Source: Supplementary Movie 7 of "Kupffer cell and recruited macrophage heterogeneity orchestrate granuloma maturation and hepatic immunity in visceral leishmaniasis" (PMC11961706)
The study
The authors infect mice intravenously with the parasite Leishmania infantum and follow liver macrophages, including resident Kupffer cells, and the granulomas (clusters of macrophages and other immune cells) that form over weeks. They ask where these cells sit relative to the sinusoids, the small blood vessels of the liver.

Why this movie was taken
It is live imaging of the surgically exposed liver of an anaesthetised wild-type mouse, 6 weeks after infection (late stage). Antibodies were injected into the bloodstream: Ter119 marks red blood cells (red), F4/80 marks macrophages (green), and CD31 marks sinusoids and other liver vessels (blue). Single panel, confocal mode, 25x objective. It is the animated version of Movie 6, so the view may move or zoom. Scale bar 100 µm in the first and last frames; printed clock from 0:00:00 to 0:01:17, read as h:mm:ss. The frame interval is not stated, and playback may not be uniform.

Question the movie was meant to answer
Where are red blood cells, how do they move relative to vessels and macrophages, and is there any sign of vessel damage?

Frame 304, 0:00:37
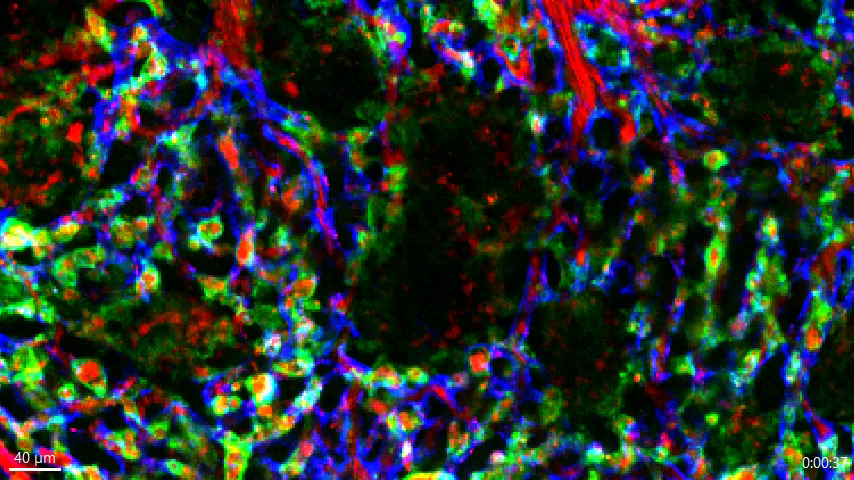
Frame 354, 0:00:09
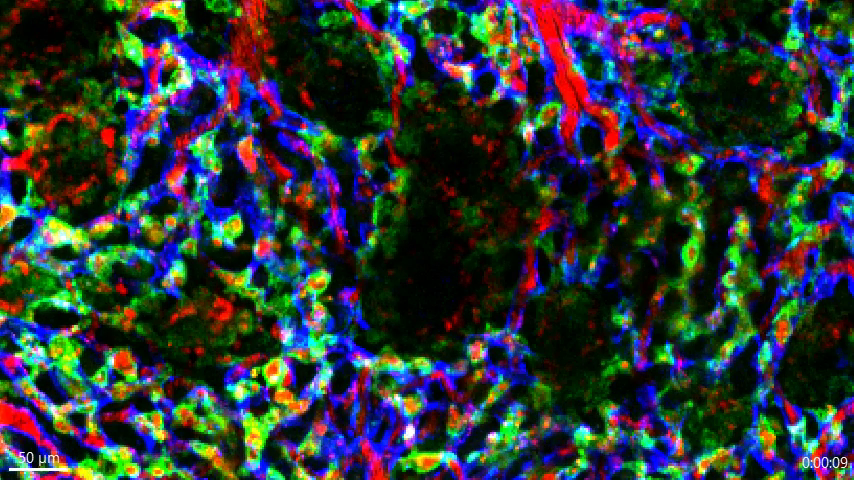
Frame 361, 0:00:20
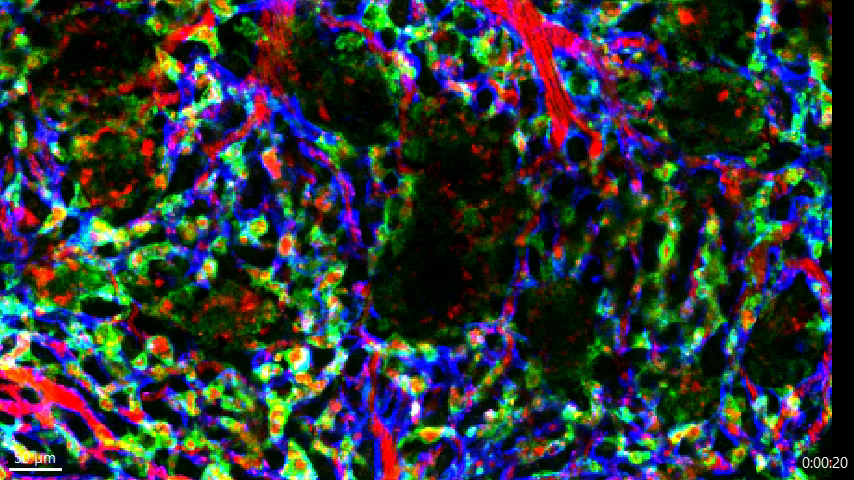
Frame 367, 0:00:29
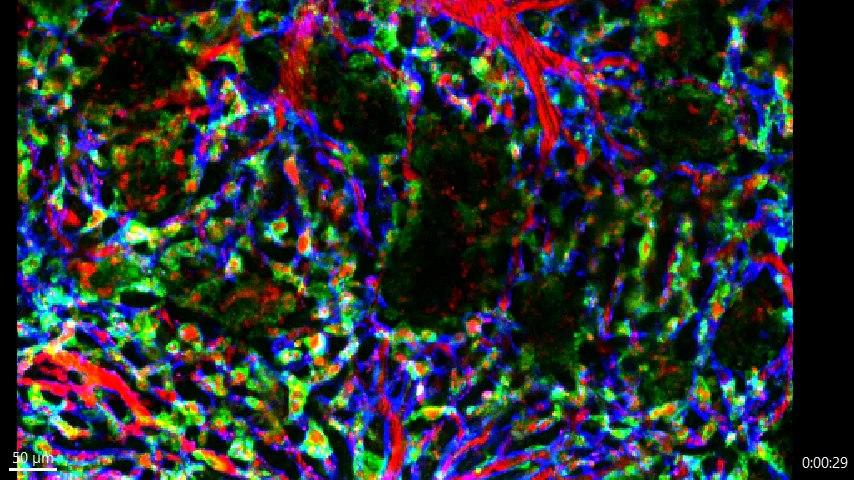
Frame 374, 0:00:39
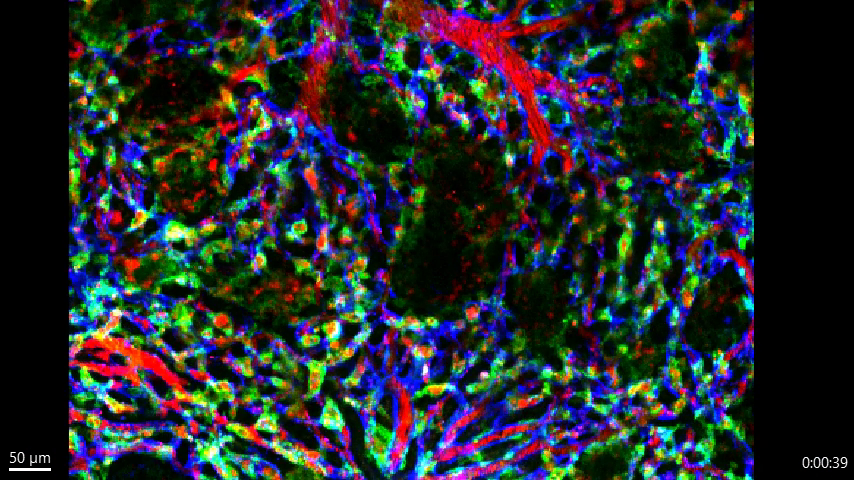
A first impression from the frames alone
Local perfusion appears to switch route around one granuloma at about 0:40-0:50. Seen: the narrow passage carries repeated Ter119 trains from about 0:02 to 0:38, then looks nearly empty in the sampled frames from 0:43 onward. The short curved channel does the opposite, staying mostly empty early and filled from about 0:46 to the end. Ter119 on the ringed lesion's margin becomes prominent at about 0:51-0:53. The notes treat these separately, but their order looks like one redistribution of blood around a lesion. Inference: a transient plug or a change in macrophage or endothelial calibre could divert flow. Drift is the main rival, although gain and loss occur close together.

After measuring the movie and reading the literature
One liver sinusoid stops; rerouting not shown
Beside a granuloma in an infected mouse liver, one narrow blood channel stops carrying red cells as macrophage-marker-positive material, possibly a lodged cell, appears in it, but the vessels that fill later cannot be tied to that stop and partly reflect tissue drift.

What cannot be tested comes first: this is one optical plane with no cell identity, flow direction or independent repeat. A plug, or any cause of a stop, is therefore inference.

The first reader proposed that blood changes route around one granuloma at about 0:40-0:50. Movie 7 replays 79 time points, sometimes backward, so I measured its parent, Movie 6, and checked the sequence in Movie 7.

The narrow passage does stop. For 38 s Ter119 flickers as red cells pass; by 46-56 s it has fallen about nine-fold. The reader missed that F4/80 signal appears in the same lumen at 37-46 s and stays as a dim body with a dark, nucleus-like hole. A prediction of a real stop was then tested: the apparently continuous upper segment, about 50 px away, also loses flicker, from 51 to 14. Four adjacent landmarks barely move. Against this, one patch beside the upper segment drops in similarity from 0.98 to 0.79 in those seconds, the two segments' red signals correlate only weakly, and reverse exchanges are about as common as this kind. I give a lodged or protruding cell 0.45-0.5.

It is also a lone case. Of 28 patches that stop persistently, only 1 shows an F4/80 rise above 30, and it is this channel. Macrophage plugging is not a general feature of stopping here.

The other two parts are weaker. The curved channel fills from 44-47 s, but its CD31 disappears simultaneously and nearby cells start to shift. The ring margin rises at 59-64 s, not 0:51-0:53, as strong drift begins.

Nor is one redistribution shown. Red-loss sites have no excess of nearby, near-simultaneous gains (80 of 223; shuffled 91 +/- 7), and a pair-count version, which usually detects planted coupling, gives p=0.91. In favour, 3 of 8 persistent-start patches lie near the curved channel, but with 28 stops across the field such proximity is weak evidence. One true diversion remains possible, at about 0.1.

The source paper reports streaming sinusoids, unperfused granulomas and static red cells with F4/80+ sinusoidal cells; its track figure sums over time. The nearest opened work shows absent or intermittent flow around Listeria liver foci. What is left as new is one timed stop beside a Leishmania granuloma, in one animal. Volumetric imaging with a nuclear or monocyte label would decide it.

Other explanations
1. Coordinated rerouting (about 0.1). FOR: narrow loss precedes curved fill by a few seconds, and 3 of 8 persistent-start patches lie near it. AGAINST: no excess coupling field-wide, with a planted control usually detected; 28 stop patches in the field make a nearby pair unremarkable (inference); ring timing is wrong; no vessel connection is shown. The field test cannot exclude a single true diversion.
2. Focal drift: about 0.4 narrow passage, 0.5 curved, 0.6 ring. FOR: strong global drift after about 62 s, severe drift in Movie 4, and the local similarity losses listed above. AGAINST, narrow passage: most adjacent landmarks stay still and the stop extends along about 50 px.
3. Adjacent macrophage protrudes rather than a carried cell lodging: about 0.2, within the 0.5 for a real cell. FOR: its cap brightens first. AGAINST: about 10 um in about 5 s is far faster than the 2-21 um/min of crawling liver monocytes, if the clock is true.
4. Flow stops for another reason and F4/80 is incidental. FOR: the upper segment stops without F4/80 gain, and 27 of 28 stop patches lack an F4/80 rise above 30. Not separable here.
5. Bleaching or display gain: rejected for the narrow passage; green rises as red falls while neighbours stay flat.

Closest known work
Nearest opened: PMC5958313 (passages), Listeria liver foci exclude perfusion, with a border zone of absent or intermittent flow and myelomonocytic cells reorganising sinusoids. Left as new: one timed stop with F4/80 material appearing in the lumen, beside a Leishmania granuloma. PMC11961706 (passages): same recording; static red cells with F4/80+ cells in sinusoids, no timed stop found. PMC4072804 (passages): liver monocytes crawl at 2-21 um/min or transit rapidly; no flow arrest in the passages read. Not opened, search openings only: PMC8395146 and PMC8962364 (leukocyte plugging and capillary stalling in brain), PMC1550823 (leukocyte sticking in septic rat sinusoids).

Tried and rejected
Field-wide coupling of loss and gain: none found, planted control usually detected. Burst of switching at 40-50 s: none; changes cluster at the start and after 60 s, where window edges inflate counts. Red-loss/F4/80-gain as a general phenomenon: 5 sites at 26-56 s against 4 reverse; of six sites viewed, several look like flicker or wall change. Persistent stops as general F4/80 plugs: 1 of 28 patches rises by more than 30. Upper-to-lower channel continuity by red-signal correlation: weak, -0.13 to 0.37 at 1 s sampling. Movie 4 as control: unusable from drift. Exact 1.000 s steps may be a software default, so speeds are provisional.

